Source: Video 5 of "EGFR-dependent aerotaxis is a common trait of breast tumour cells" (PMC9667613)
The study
The authors take cells freshly isolated from human breast tumours, confine them under a glass coverslip so that their own respiration lowers the local oxygen, and test whether and how the cells move in the resulting oxygen gradient.

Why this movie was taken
It belongs to the part that repeats the confinement assay inside an extracellular matrix gel. The cells are primary epithelial (EpCAM-purified) cells from one patient tumour, T6 (invasive breast carcinoma of no special type, grade 1). About 4,000 cells were spotted as a 1 µL drop in a well of a 96-well plate, left to adhere, covered with 4 µL of Cultrex basement membrane extract (similar to Matrigel), then topped with a 6 mm coverslip; medium was added after the gel set. A companion movie shows untransformed MCF10A cells in the same conditions. Single panel, unlabelled cells, Incucyte time-lapse; printed clock from 0 h to 60 h, 31 frames (about 2 h apart if evenly spaced). Scale bar 0.5 mm.

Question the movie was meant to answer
What do these confined tumour cells do over 60 h when they are embedded in extracellular matrix?

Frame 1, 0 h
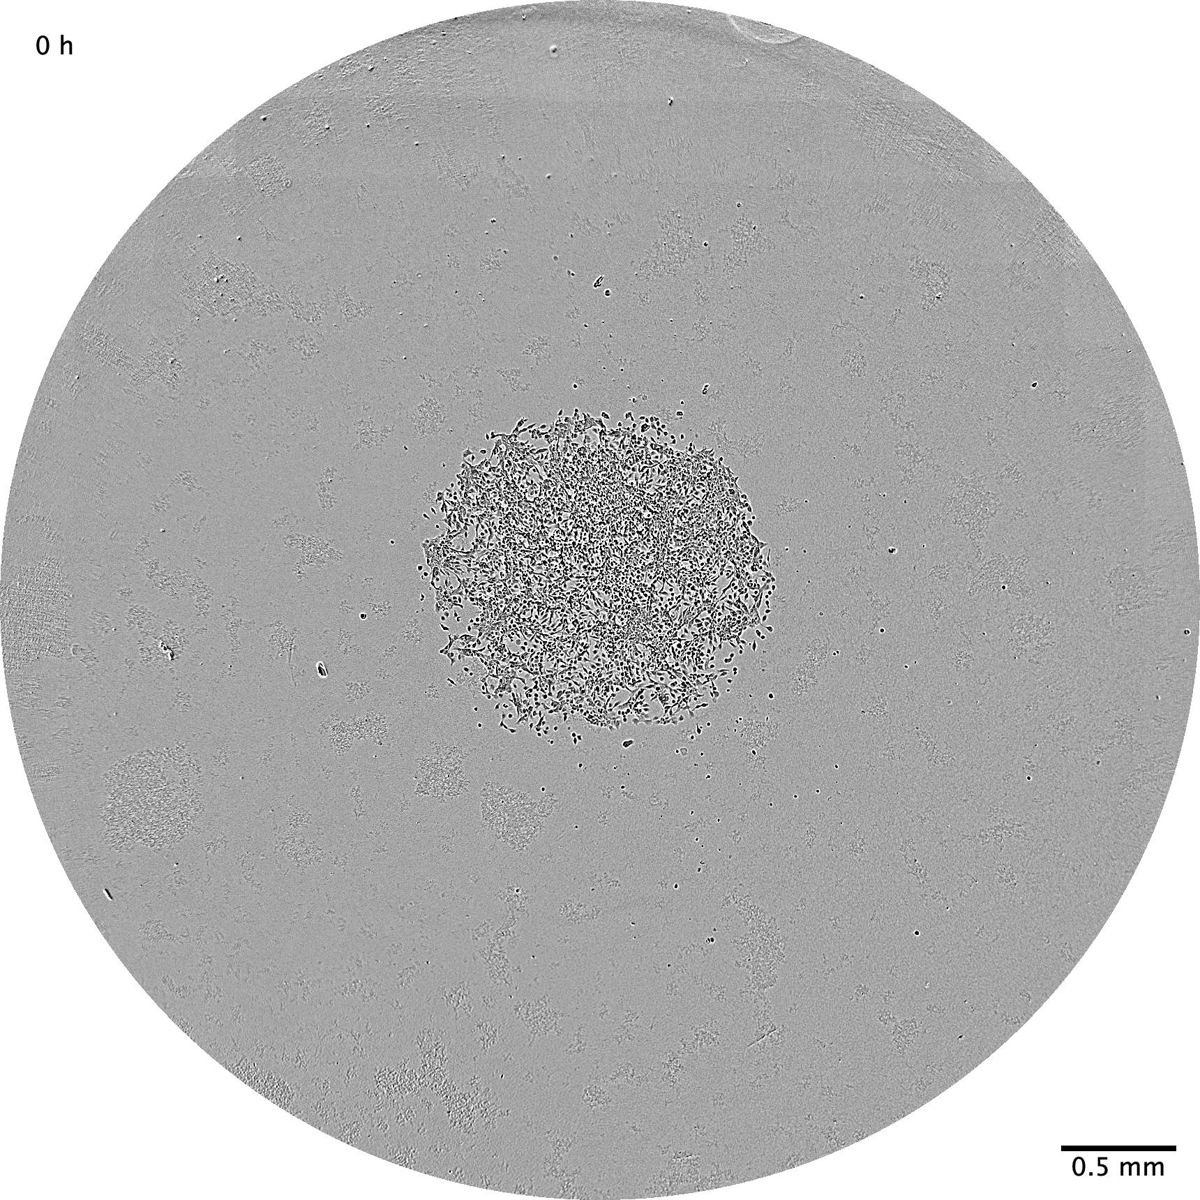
Breast tumour epithelial cells sit here as a compact colony on the well floor, overlaid with basement membrane extract and capped by the coverslip. Basement membrane gels are rich in laminin and collagen IV, which epithelial cells grip through integrins; to travel, a cell must squeeze through, remodel or slip beneath that meshwork. The cells also consume oxygen through mitochondrial respiration, while the glass blocks supply from above, so oxygen can reach them only by diffusing in from the coverslip's edge. In confined colonies of other cells, this depletes oxygen most at the crowded centre and sets up a gradient rising outward, which can direct cells to move away (aerotaxis). The experiment asks whether primary tumour cells still do this with matrix around them.

At 0 h the cells have already adhered: many are spindle-shaped or angular and linked into a network, while others, especially loose ones at the rim, remain rounded. The colony, about 1.5 mm across, keeps the outline of the deposited drop, and almost no cells lie in the gel beyond it, so dispersal has not begun. Rim cells show no consistent outward orientation. Oxygen is not measured here; any gradient is probably only starting to form.

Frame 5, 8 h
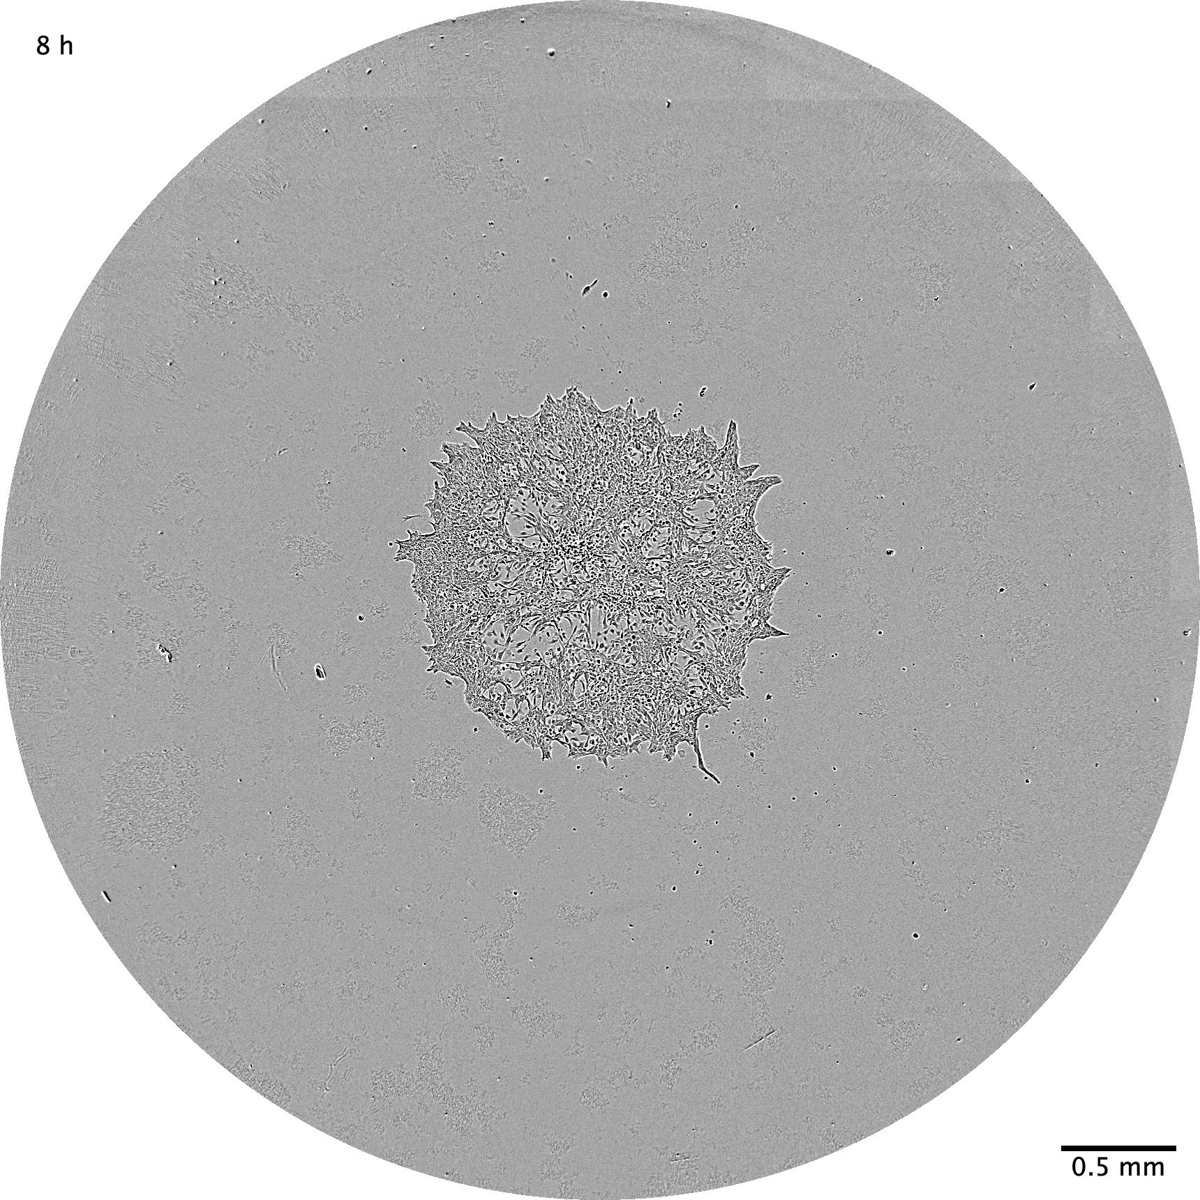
The tumour cells switch from loosely attached individuals to a cohesive sheet that pushes into the surrounding matrix as multicellular points. Over the first 4 h rounded cells become spread or spindle-shaped, and the stragglers at the rim join a nearly continuous border. From about 6 h this border sprouts outward-pointing spikes. One protrusion at the lower right, already visible at 4 h, thins by 8 h into a strand led by a single slender cell and reaching roughly 0.2 mm beyond the sheet. Most spikes are several cells wide and stay connected, which suggests collective invasion, probably with tip cells pulling on matrix through integrins while cadherin junctions hold followers; the concave edges between spikes fit actomyosin tension along the margin.

Inside, the cells draw together into aligned bundles, opening cell-poor gaps, so contraction and outward movement accompany each other. The main front has advanced only about 0.05–0.1 mm, and the spikes are uneven around the rim. Their outward direction fits aerotaxis, but spreading into free space from a crowded colony would look similar this early.

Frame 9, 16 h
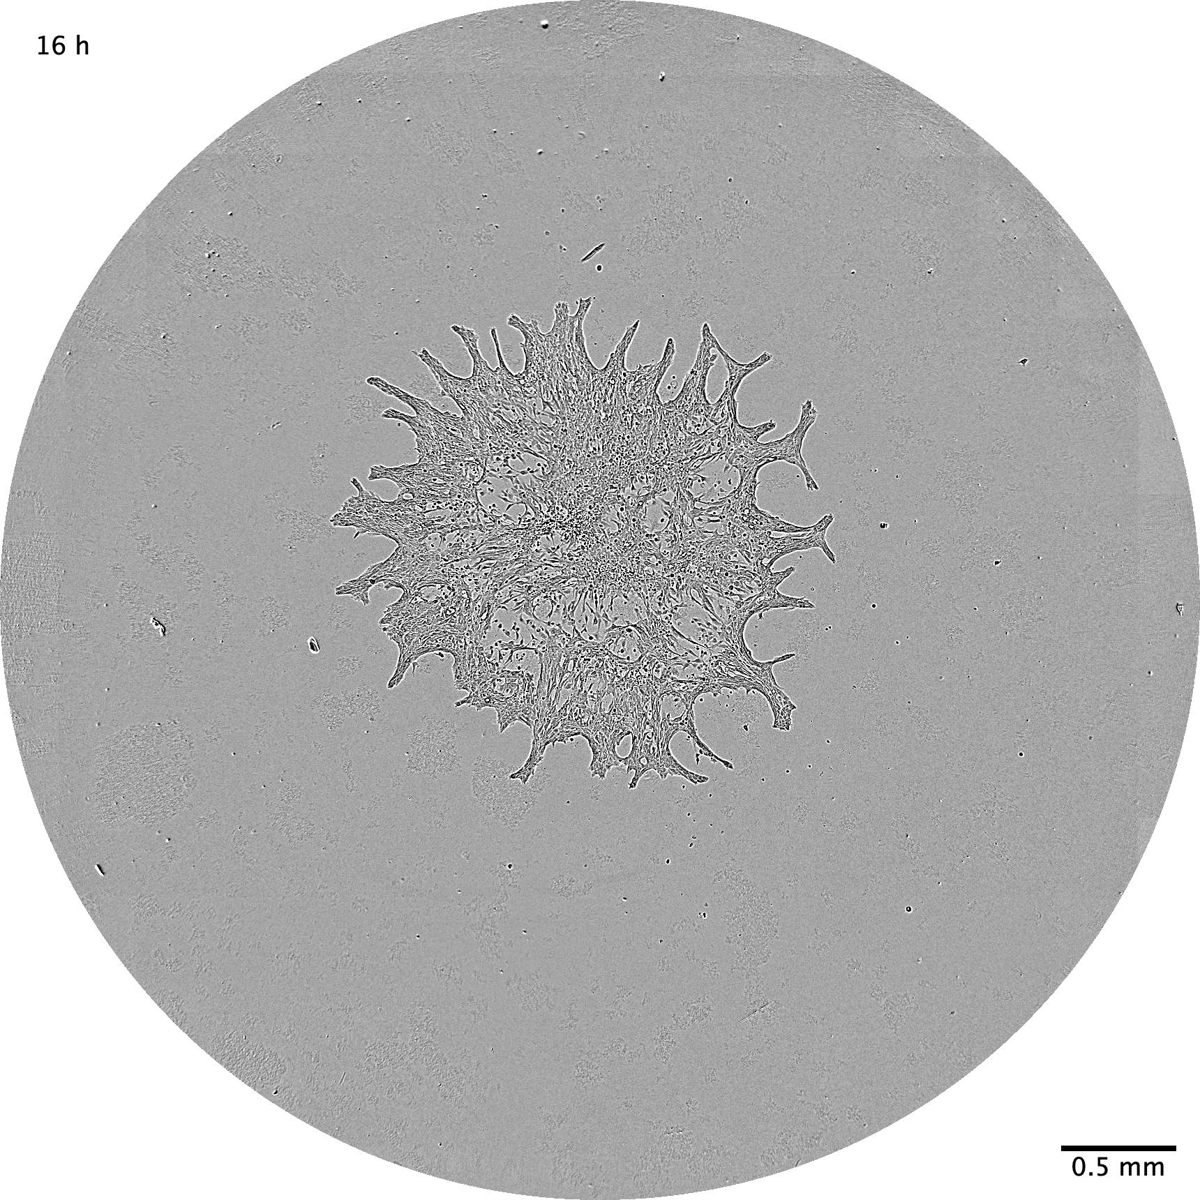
The tumour cells are now invading collectively, turning the short spikes into multicellular arms that draw the sheet outward in nearly every direction. Allowing for the whole-field shift, most arm tips gain about 0.2–0.3 mm in 8 h, roughly 25–35 µm/h, while one lower sector stays blunt and lags. The thin strand seen at 8 h does not hold: its lead cell comes off and rounds up by 10 h, stretches out again just ahead of the tip at 12 h, and appears to be back on the arm by 14 h. The lasting arms are broader and filled with aligned cells, so followers are probably reinforcing each route, and a one-cell-wide lead seems too weakly held. Several tips splay or fork, and two neighbouring arms near the upper rim meet to enclose a gap, suggesting tip cells probe the matrix and rejoin. The smooth concave margins between arms deepen, as expected if taut actomyosin bridges anchored tips.

Behind the arms, spindle cells align radially and interior gaps persist, with rounded cells remaining near the centre. Expansion therefore probably comes mainly from redistribution rather than division. Apart from that lead cell, almost no cells detach. The all-round radial polarity strengthens the case for directed escape, but crowding or contact guidance could also produce it.

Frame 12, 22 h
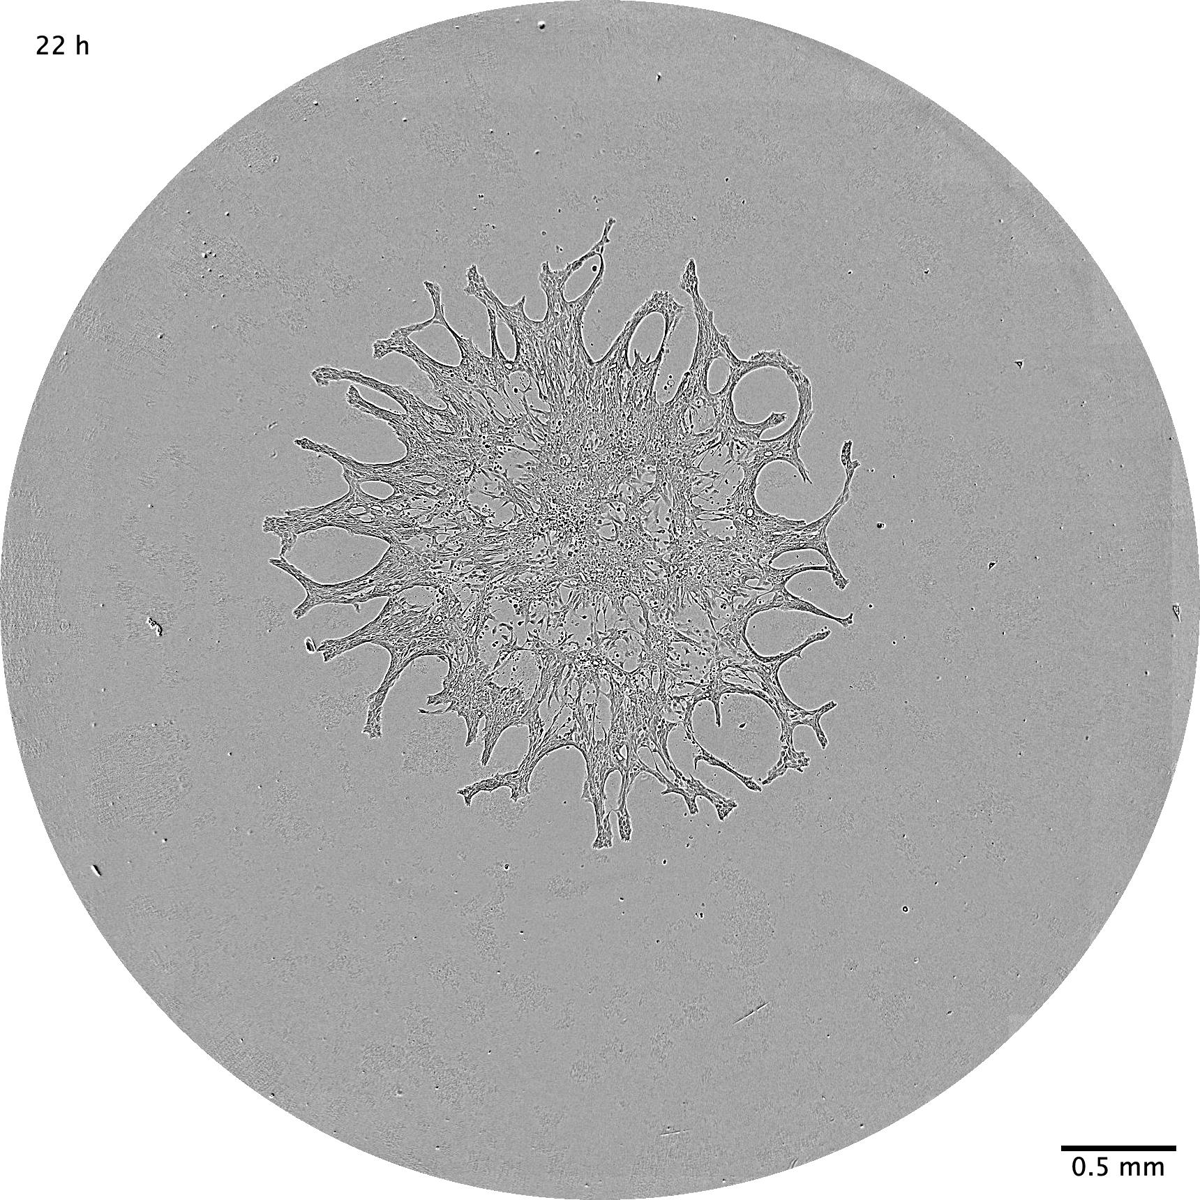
The tumour cells keep invading collectively, and neighbouring arms now fuse into loops, so the smooth-edged colony is becoming an open network. Many arms lengthen by another 0.2–0.35 mm in 6 h, roughly 35–55 µm/h and faster than before, widening the colony to about 2.6 mm. Arms on the right advance less outward, and several of their tips curve sideways instead.

Two arms near the top converge and join, and a curved branch closes a ring at the upper right. Tip cells probably find each other by contact or along matrix tension, then join through cadherins. Some links fail: a thin bridge beside that ring is present at 18 h but gone by 20 h, suggesting that pull outmatched adhesion. The blunt lower-left sector is now sprouting.

Arms remain filled with aligned followers, and few if any cells escape. Outward growth still fits aerotaxis, but the bending and fusion show that local cues also steer tips.

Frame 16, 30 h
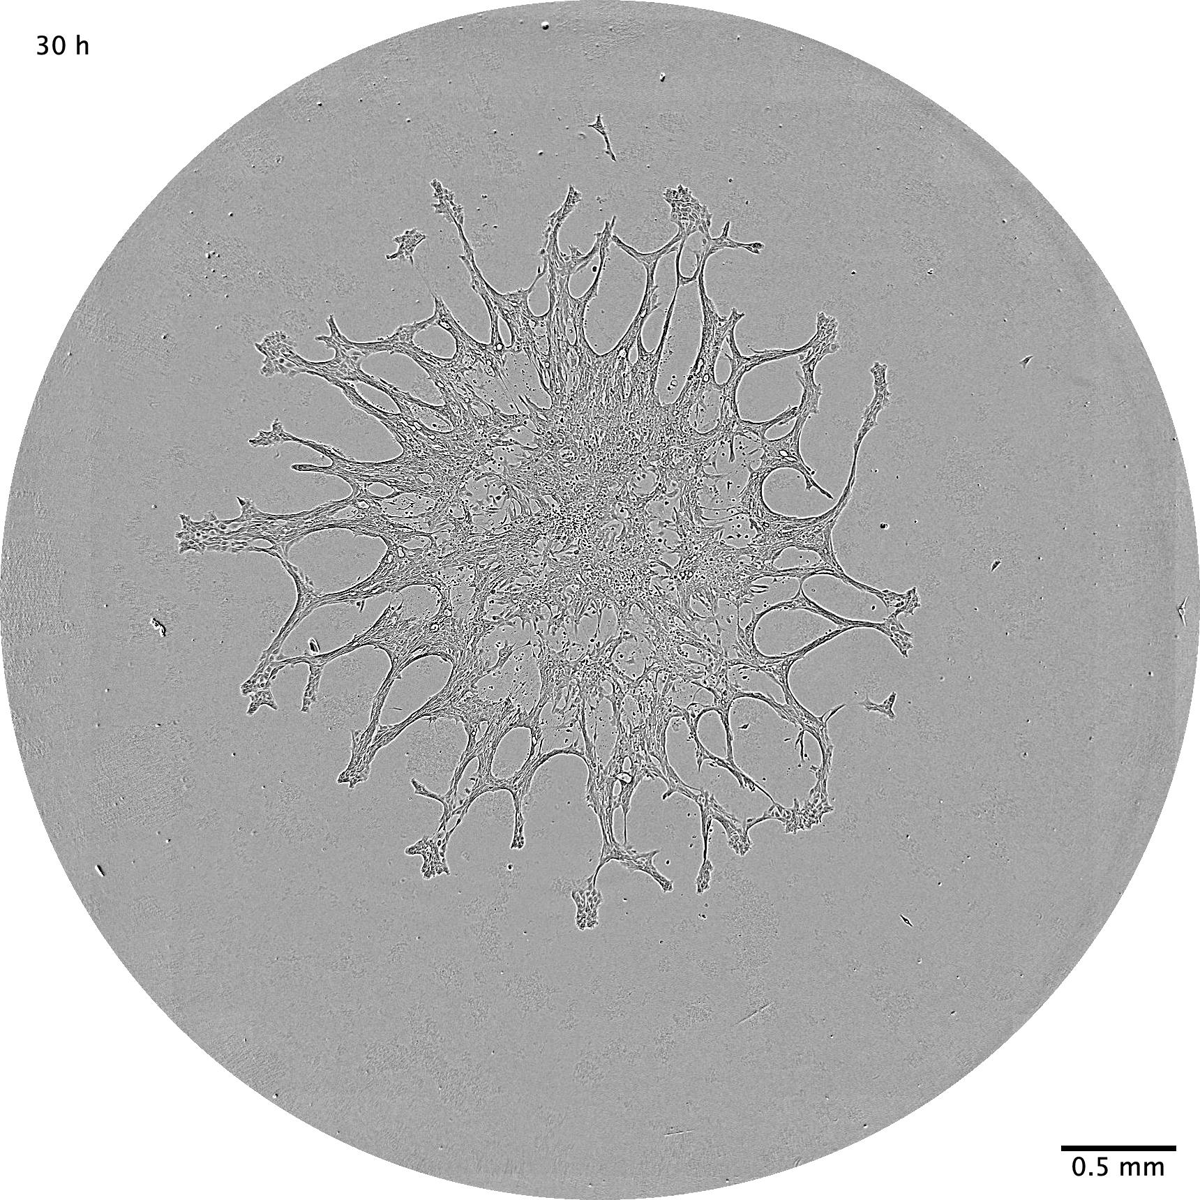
The tumour cells keep invading collectively, but tip groups now begin breaking free. Most leading tips advance another 0.2–0.4 mm in 8 h, roughly 25–45 µm/h, widening the colony to about 3.2 mm. Many tips swell into compact multicellular clusters while the stalks behind them thin, so leaders are probably pulling away faster than followers resupply the stalk.

Where a stalk gives way, a small group separates: a group of only a few cells at the top by 24 h, then two more, at the upper left and lower right, by 30 h. The top group continues outward at about 40 µm/h. Continued travel without a physical link argues against pushing from the crowded colony as the sole driver, and fits aerotaxis, although persistent polarity would also explain it.

Elsewhere adhesion holds: neighbouring arms on the right and at the top join into new closed loops. The centre remains populated and rounded cells persist there, so many cells have not joined the exodus.

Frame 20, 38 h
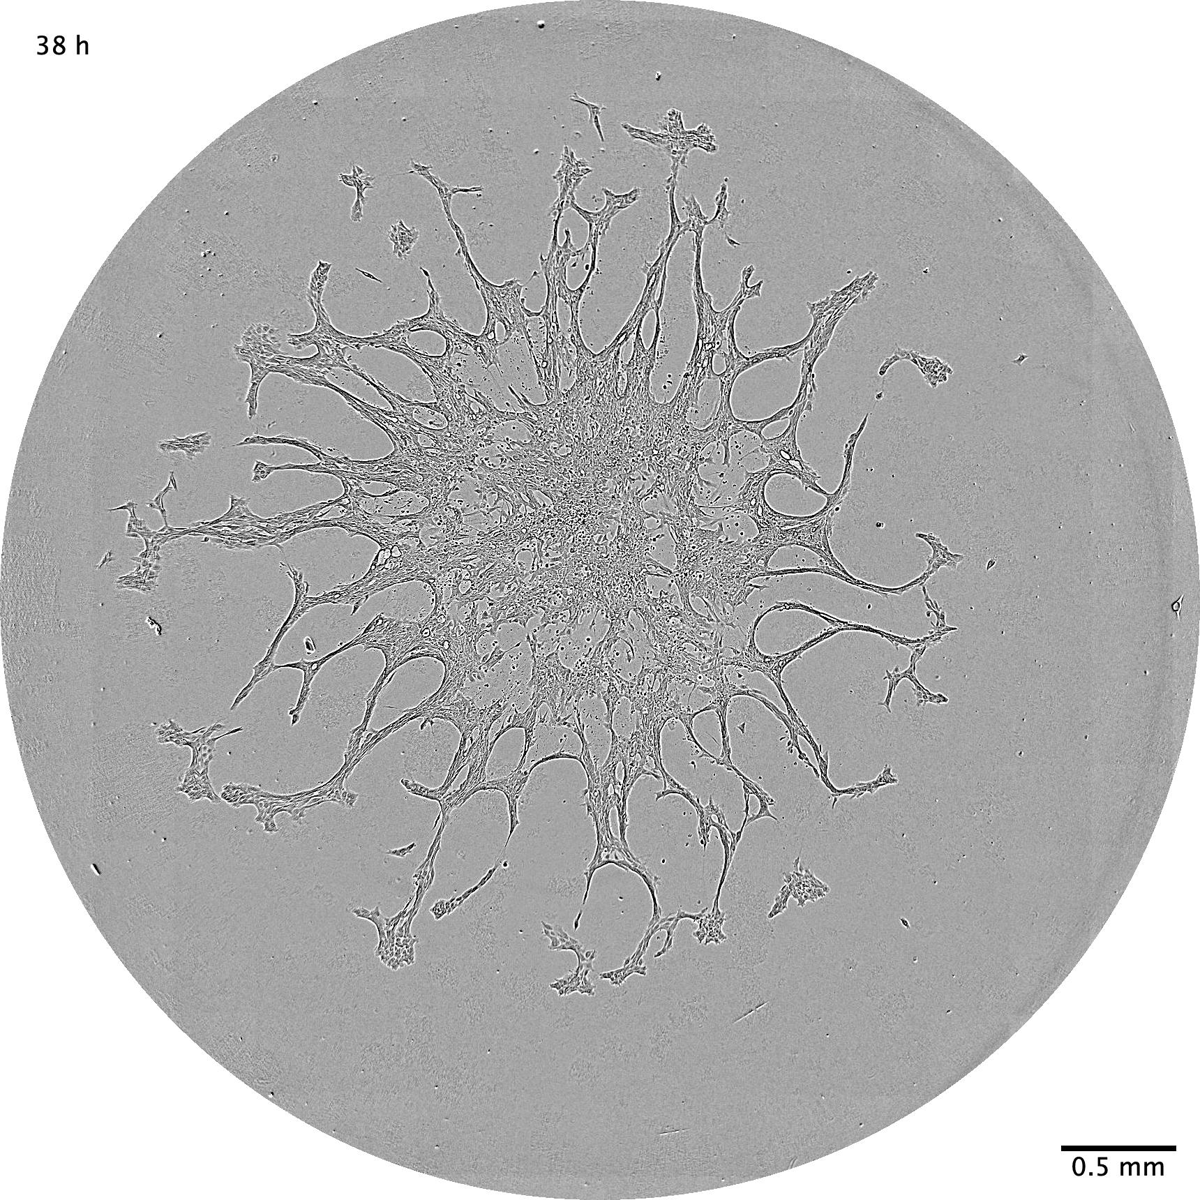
The tumour invasion is shifting from a connected network toward release of multicellular groups, as leaders outrun the cells feeding their stalks. Clusters break free at the bottom by 32 h, at the lower and upper right by 34–36 h, on the left and lower left by 36–38 h, and a second one at the upper left by 38 h; the abandoned stalks end in tapered points. Failure at the thinned stalk while each cluster stays compact suggests that local tension exceeds adhesion there, rather than a general loss of cadherin junctions.

Separation can already be undone: the small lower-right group freed by 30 h turns toward the neighbouring right-hand arm and is part of it by 34 h.

The new lower-left and lower-right groups still move outward at roughly 35–50 µm/h, and the spread reaches about 3.7 mm. The top group freed earlier slows to about 10 µm/h and the first upper-left one nearly stops, so detachment does not guarantee continued escape, weakening the earlier inference from the top group. Several tips also splay sideways, perhaps because the oxygen cue is shallower farther out, or because small groups lose polarity. Some loops open while others close at the bottom, so junctions remain dynamic. The centre stays populated.

